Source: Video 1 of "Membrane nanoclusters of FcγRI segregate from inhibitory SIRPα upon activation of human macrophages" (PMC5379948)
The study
The authors use super-resolution, TIRF and confocal microscopy to examine how activating Fcγ receptors and the inhibitory receptor SIRPα are arranged on the surface of primary human monocyte-derived macrophages, on surfaces with or without ligands for these receptors.

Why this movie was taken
It is the nonactivating condition, a glass slide coated with poly-L-lysine (PLL) and no IgG; a companion movie uses slides coated with human IgG. Cells were labelled in suspension with a nonblocking anti-FcγRI antibody carrying Alexa Fluor 488 and imaged live by TIRF as they landed, so the grey signal is labelled FcγRI at or very near the glass. No drug was added. Left: wider view with clock; right: apparently the white-boxed region enlarged. The clock (apparently min:s) runs from 00:00 to 05:23; the stated frame rate for PLL is 100 ms per frame. Scale bar lengths are not stated in the text available.

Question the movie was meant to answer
How do cell shape and the distribution of FcγRI at the contact surface behave over time when a macrophage lands on a surface without IgG?

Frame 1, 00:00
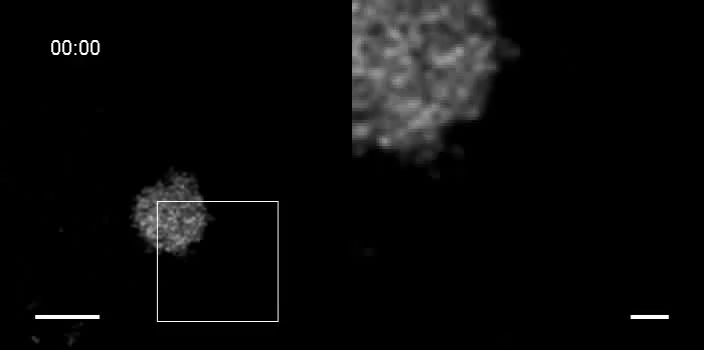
A human macrophage has just settled on poly-L-lysine, and the underside of its plasma membrane already lies close enough to the glass for its labelled FcγRI to be excited by TIRF. FcγRI binds IgG with high affinity and signals through the ITAM-bearing FcR γ chain. In other work, IgG on a surface engages these receptors, Src-family kinases phosphorylate the ITAMs, and Syk recruitment drives actin-based spreading and phagocytosis, while SIRPα, bound to CD47, opposes this through SHP phosphatases. Here the glass offers no IgG, only positive charge that holds the negatively charged cell surface, so the movie tests what adhesion does to cell shape and FcγRI without deliberate receptor engagement.

At this moment the contact is compact and roughly round, which fits a cell early in attachment that has not spread widely. FcγRI covers the whole footprint as a fine mottle of brighter patches and dimmer gaps, with no ring at the rim or central accumulation. The patches could be receptor clusters, but folds or microvilli pressed nearer the glass would also look brighter. Faint, short projections at the margin carry some receptor and are probably ruffles or microvilli touching down, though one frame cannot show whether they are advancing.

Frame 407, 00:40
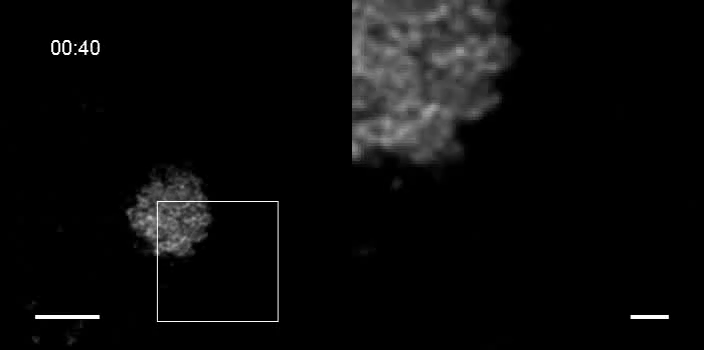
The macrophage is enlarging its contact with the poly-L-lysine slowly and on most sides: over 40 s the contact area grows by about 14%, which is only about 7% in diameter, and the footprint stays nearly round. Membrane advances in short, blunt lobes. Along the lower margin, scattered faint tips give way to a continuous receptor-bearing lobe, and the projection on the right flank is absorbed into a broader bulge. At least some of the early projections were therefore forerunners of contact. Small actin-driven protrusions could do this, but charge attraction pulling slack, folded membrane down would look similar. A new isolated spot just beyond the lower edge may be the tip of another protrusion touching down.

FcγRI extends into the new lobes without building up at the rim. Inside the footprint, a bright bar and a dark cleft keep their places for about 30 s, though the bar is breaking up by 00:40. Such persistence suggests slow-moving clusters or stable membrane folds rather than freely diffusing single receptors; this signal cannot separate the two.

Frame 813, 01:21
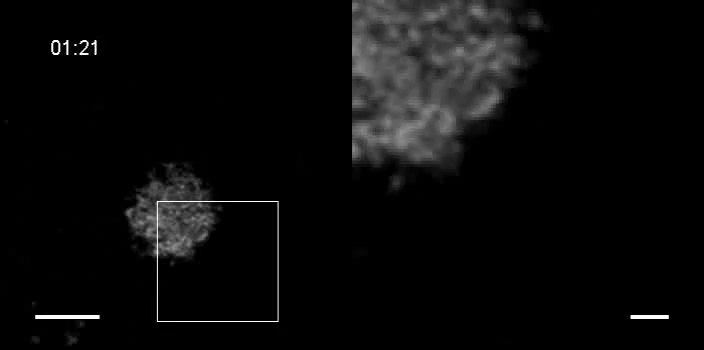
The macrophage is still attaching slowly and has not switched to rapid, sheet-like spreading. Its footprint widens by only about 5% in 40 s, mostly on the right flank, while the lower margin barely advances. The spot beyond the lower edge stays in place, brightens and gains a faint link to the cell body, which supports the earlier reading of a protrusion tip touching down. From about 01:07 a second receptor-bearing tip appears off the right flank and persists. These are probably filopodia, microvilli or small ruffles held by the charged glass, making contact ahead of the main margin.

FcγRI remains spread across the footprint, but one lower-right lobe has kept a bright crescent at its edge since about 00:54, so the rim is no longer uniformly plain. Without IgG, a curled or tightly pressed membrane edge is a likely cause, although local receptor crowding is possible. Nearby, a second bright bar, separate from the one beside the cleft, opens into an arc around a dimmer patch, while the bar beside the cleft shrinks to a spot. Most of the mottle nevertheless keeps its places over these 40 s, so the changes are local. The middle of the contact has begun to dim, by roughly a tenth, as the edge gains signal.

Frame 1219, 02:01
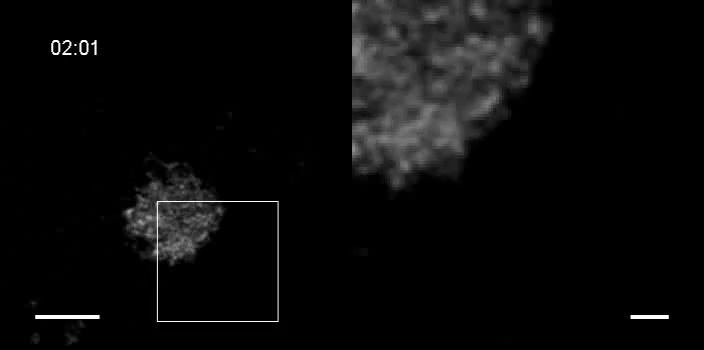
The macrophage keeps enlarging its contact by filling in behind outposts that have already touched the poly-L-lysine. The spot below the lower margin barely moves, but receptor-bearing membrane bridges the gap to it by about 01:34. The right-flank tip is similarly absorbed into the margin by about 01:48–02:01. Fixed tips with membrane closing in behind them suggest that charge anchors protrusions and slack membrane then zips down, although local actin growth could also close these gaps. At the lower left, membrane extends around a small gap that stays dark, so that patch of surface is bypassed rather than pulled down. By 02:01 thin, looped processes also show at the upper margin, probably ruffle edges or filopodia near the glass, and the first faint specks appear beyond them.

The FcγRI crescent stays put from 01:21 to 02:01 while dimmer membrane appears outside it, so it is not receptor accumulating at an advancing edge. A stationary fold or a slow-moving cluster fits better. Receptor remains spread without a ring, but the middle of the contact dims by about 15% while the newly covered outer zone brightens. That fits a limited pool of labelled receptor being spread over more contact, or the centre easing away from the glass.

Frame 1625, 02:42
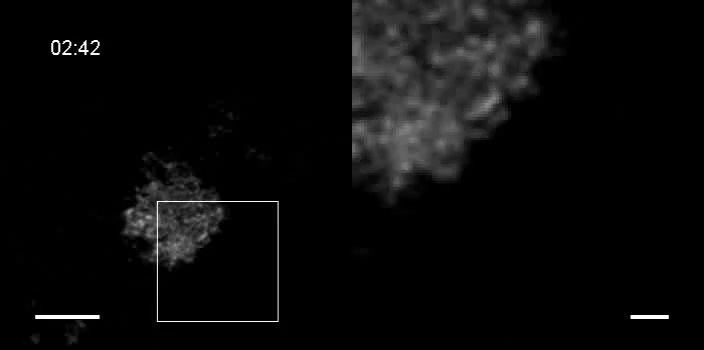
The macrophage has nearly stopped widening, its area growing by only about 4% in 40 s, and now adds contact at a few points on its margin. The old outpost on the lower edge stays fixed, but from about 02:22 a faint receptor-bearing point grows beyond it and broadens at its base by 02:42. The blunt lobe beside it fills in and gains a brighter rim, and faint membrane appears off the right flank. On the upper side the loops become more extensive, leaving a lacy border. New contact thus starts from earlier anchor sites, probably through small actin protrusions or slack membrane settling onto the charged glass. There is still no broad lamellipodial sheet.

The FcγRI crescent has now stayed in place for nearly two minutes, with a dim loop of membrane outside it, so a stable fold or a trapped cluster remains likelier than freely diffusing receptor. Elsewhere, receptor remains spread across the footprint.

Beyond the lacy side, the specks that first showed around 02:00 multiply, and a faint trail of signal appears between them and this macrophage. They could be sparse contacts of this cell's own thin processes or the first surface protrusions of a second cell touching down.

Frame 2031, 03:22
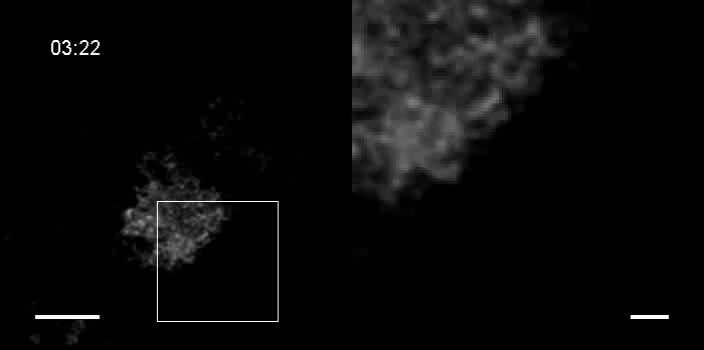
The macrophage has almost settled into a stable contact with the poly-L-lysine, and mainly its edge is still remodelling. The lower lobe and its rim keep their outline for 40 s, and the faint point beyond the old outpost persists without lengthening much, so that site has stalled. The right flank is the most active: dim receptor-bearing membrane reaches outward from about 02:55, is longest around 03:09, and then holds or fades slightly. Just above the crescent, the margin fills out into a small loop around a dimmer centre. Loops also persist at the upper margin. These are probably ruffles or folds touching down by their rims, with membrane between them still farther from the glass.

The FcγRI crescent remains fixed, now for about two and a half minutes, and most of the mottle also keeps its places. Receptor still shows no ring or central accumulation. The middle of the contact dims by about 15%, most on the upper right and least in the lower lobe. Bleaching could contribute, but debris stuck to the glass nearby has not dimmed steadily since the start. Uneven loss therefore suggests that receptor near the glass is thinning out or that this membrane is lifting.

The specks beyond the upper side persist without merging, so a second landing cell remains unproven.

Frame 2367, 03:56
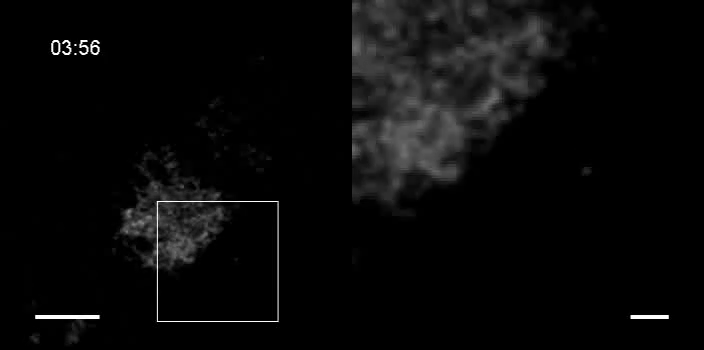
The macrophage holds a nearly fixed contact with the poly-L-lysine, and its edge gains only thin fringes. Off the right flank, dim receptor-bearing membrane that had stalled reaches farther from about 03:39 and is still there at 03:56, so that site probes intermittently. Between the crescent and the lower lobe, faint loops of membrane fill the notch from about 03:34. The point beyond the old outpost gains only a small, faint extension. Local actin protrusion or slack membrane settling onto the charged glass could each explain such slow, patchy additions.

The FcγRI crescent stays in place for a third minute and keeps its length, fading no faster than the footprint around it, so whatever holds it is not relaxing. The lower lobe loses its brightest punctum. Receptor still forms no ring.

A spot appears well away from the margin at about 03:48, reaching full brightness within about a second and showing no visible link to the cell. So abrupt an arrival fits a shed vesicle or antibody aggregate landing on the glass, although the tip of a long protrusion touching down is also possible.

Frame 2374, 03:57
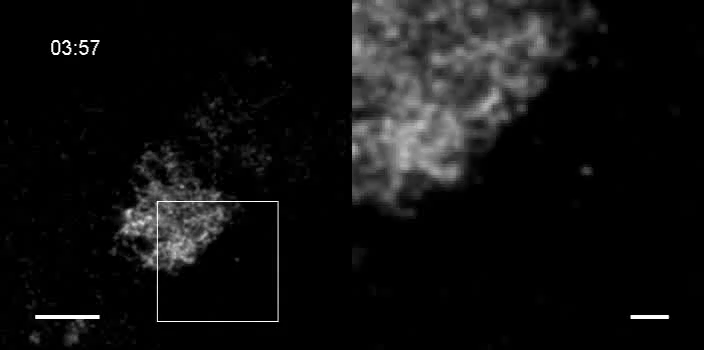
The macrophage does not visibly change its contact with the poly-L-lysine in this roughly one-second interval. FcγRI appears to brighten, but the footprint, the neighbouring specks, the detached spot and the background all brighten together within about a second. That points to a change in illumination, focus or display scaling, not receptor recruitment or membrane pressing down. The margin, the crescent and the lower lobe keep their places, and receptor still forms no ring, so brightness should not be compared across this step.

The stronger signal does show dim membrane better. The faint loops beside the crescent and the fringe off the right flank look clearer, but they were already present. The specks beyond the upper side now appear as a broader, denser scatter than the surrounding background, because signal previously too dim to show becomes visible. Much of it lies in the gap between the specks and the macrophage's lacy side. Sparse contacts from this macrophage are therefore as plausible as a second cell touching down by many small protrusions. The detached spot still shows no link to the cell.

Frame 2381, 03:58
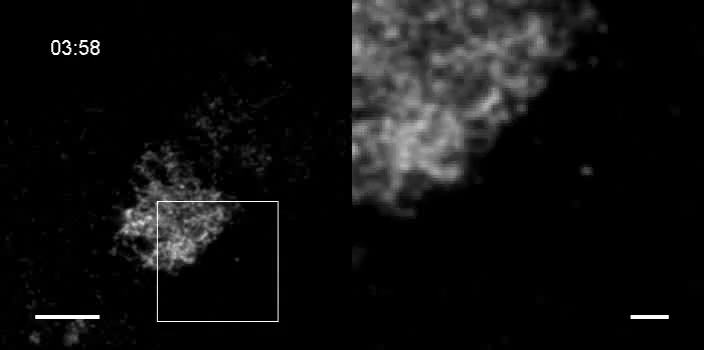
The macrophage does not visibly change over this second. Its margin, the loops around dark gaps at the upper edge, the crescent and the lower lobe all keep their places, and FcγRI still forms no ring. The higher brightness also holds, so the earlier jump was a lasting step rather than a flicker, which still fits a change in imaging better than receptor recruitment.

Even the fine FcγRI mottle is nearly unchanged, although video compression may hide small movements. The pattern therefore probably follows membrane folds or slow-moving clusters that rearrange over several seconds or longer. Individual receptors could still diffuse through a fixed fold without altering its appearance, so this stillness does not show that they are immobile. The scatter to the upper right and the detached spot also stay put, leaving their origins unresolved.

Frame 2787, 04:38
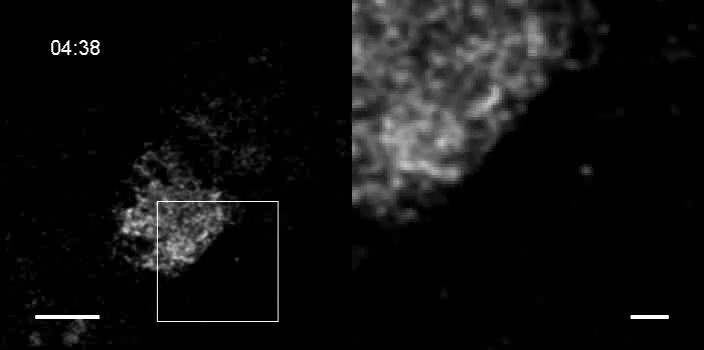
The macrophage is smoothing its margin rather than spreading farther. Over 40 s, dim receptor-bearing loops fill more of the notch between the crescent and the lower lobe, leaving a straighter edge there. Below the old outpost, the small point broadens with faint membrane instead of lengthening. The right-flank fringe resolves into a loop around a dark centre from about 04:10, and faint patches appear beyond it from 04:25. Membrane is probably settling between existing attachment points, either slack or pushed by local actin, with still no broad lamellipodium.

FcγRI changes at two places. In the lower lobe, its rim becomes a longer continuous bar by 04:38, and a punctum brightens just inside from about 04:31. On the right flank, a short bar sharpens at the base of the new loop. With no IgG on the glass, refolding or closer membrane apposition could explain all three, though small receptor clusters could too. The crescent stays fixed, and there is no footprint-wide ring.

The detached spot has not moved for about 50 s, so it is held on the glass, but its origin remains unclear. The scatter beyond the upper side is neither denser nor merging into a contact.

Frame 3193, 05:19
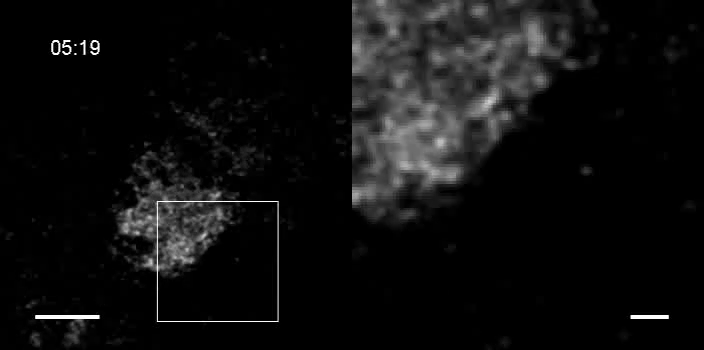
The macrophage has reached a near-steady contact with the poly-L-lysine: its outline barely advances in 40 s, and membrane is rearranged mainly inside the existing edge. In the notch beside the crescent, diffuse dim membrane resolves from about 04:58 into a brighter outer band around a dark gap. The cell therefore seems to hold the glass there by an outer fold or ruffle edge, with the membrane behind it still lifted. Slack membrane or weak actin activity could maintain this, and no lamellipodial sheet appears.

Within the lower lobe, the FcγRI bar keeps its place and length but looks more beaded, and it does not extend into a receptor rim. A fold pressed to the glass or a trapped cluster would both persist like this. The punctum inside also persists and stands out more sharply by 05:12, partly because the membrane around it dims. The crescent remains in place. After more than five minutes without IgG on the glass, FcγRI is still patchy across the footprint, with no ring.

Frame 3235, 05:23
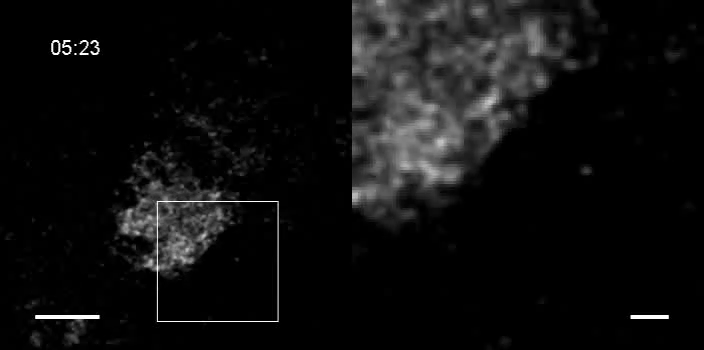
The macrophage does not visibly change its contact with the poly-L-lysine in these last four seconds. The crescent, the outer band around its dark gap, the lower-lobe bar and the punctum inside it all hold their places, and small brightness shifts along the bar are no larger than moment-to-moment flicker.

Over the whole movie, adhesion without IgG on the glass lets this cell gain contact slowly and patchily, then nearly stop, with no broad lamellipodium. FcγRI ends in a mottle without a ring or central accumulation, as it began, but the mottle is coarser. The middle of the contact had lost about half its signal before the imaging step at 03:57 and kept fading more slowly after it. Passive settling on the charged surface plus weak local actin activity could explain the contact growth, but actin and signalling were not imaged.

The final footprint has a lacy upper side and, at its lower left, a dark gap that membrane grew around. The scatter lies close to that lacy side, so sparse contacts from this same cell are at least as plausible as a second cell.

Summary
A macrophage landing on poly-L-lysine is probably held by charge attraction between its surface and the glass. TIRF shows labelled FcγRI only where plasma membrane lies close enough to be excited. At 00:00 the contact is compact, nearly round and mottled with receptor. Over the first two minutes its area grows by about a third (about a sixth in diameter), as blunt lobes advance and membrane fills in behind receptor-bearing tips that had already touched down (01:21–02:01). Growth then slows, reaching about half as much area again by 03:54, with loops and fringes added at the edge. One margin becomes smoother and straighter by 05:23, while the opposite side grows lacy. Sparse contacts appear beyond that side by about 02:00, multiply until about 03:00, and then hold. Before 03:57 the middle of the contact loses about half its signal while the newly covered outer zone gains, so the total changes little. FcγRI stays patchy throughout, with a few long-lived bright structures. Everything brightens together at 03:57, probably an imaging or display change, so intensities cannot be compared across that step.

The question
Without IgG on the glass, this macrophage enlarges its contact slowly and unevenly, with no broad lamellipodial sheet. The dense footprint goes from round (00:00) to broader and irregular (02:01), then to straight on one side and lacy on the other (03:58, 05:23). FcγRI remains a heterogeneous mottle, with no lasting ring or central accumulation; local bars and crescents do not spread into one. In the companion movie on IgG, a cell starting with a similar-sized contact roughly doubles its width in a minute and triples it within several minutes, leaving FcγRI in concentric bands and a bright centre. In other work, mouse macrophages on lipid bilayers lacking IgG did not engage and rolled, whereas with IgG they spread with receptor clusters at the advancing edge [PMC4789268]. The slow attachment here therefore probably owes much to the charged coating. One cell per condition cannot show what is typical, TIRF brightness mixes receptor density with membrane height, and the sparse contacts leave the full extent of the footprint uncertain.

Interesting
1. A bright FcγRI crescent stays put from about 00:54 to 05:23 while membrane appears outside it, and much of the finer mottle also keeps its places for a minute or more. Stable folds or trapped receptor clusters could do this. I am confident of the persistence, but not of its cause. A membrane dye imaged alongside FcγRI would help: a fold should brighten both, a cluster mainly the receptor.

2. The middle of the contact dims as the edge expands, while debris stuck to the glass does not dim steadily, so uniform bleaching is an unlikely full explanation. A limited pool of labelled receptor may be spreading over more contact, or the centre may be lifting. I am moderately confident of the pattern. Bleaching controls and TIRF at two penetration depths would separate these.

3. Tips touch down ahead of the margin and stay fixed while membrane fills in behind them. This suggests that adhesion anchors them and the cell surface then zips down. I am moderately confident of the sequence, less so of the mechanism. Imaging F-actin, with and without latrunculin, would test whether actin is needed.

4. Sparse contacts beside the lacy side have still not merged into a dense contact by 05:23, although faint signal lies between them and the cell. They could be this cell's thin protrusions or a second cell landing; confidence is low, and the 03:57 step exaggerates their apparent spread. Brightfield or confocal imaging above the glass would show which body they belong to.

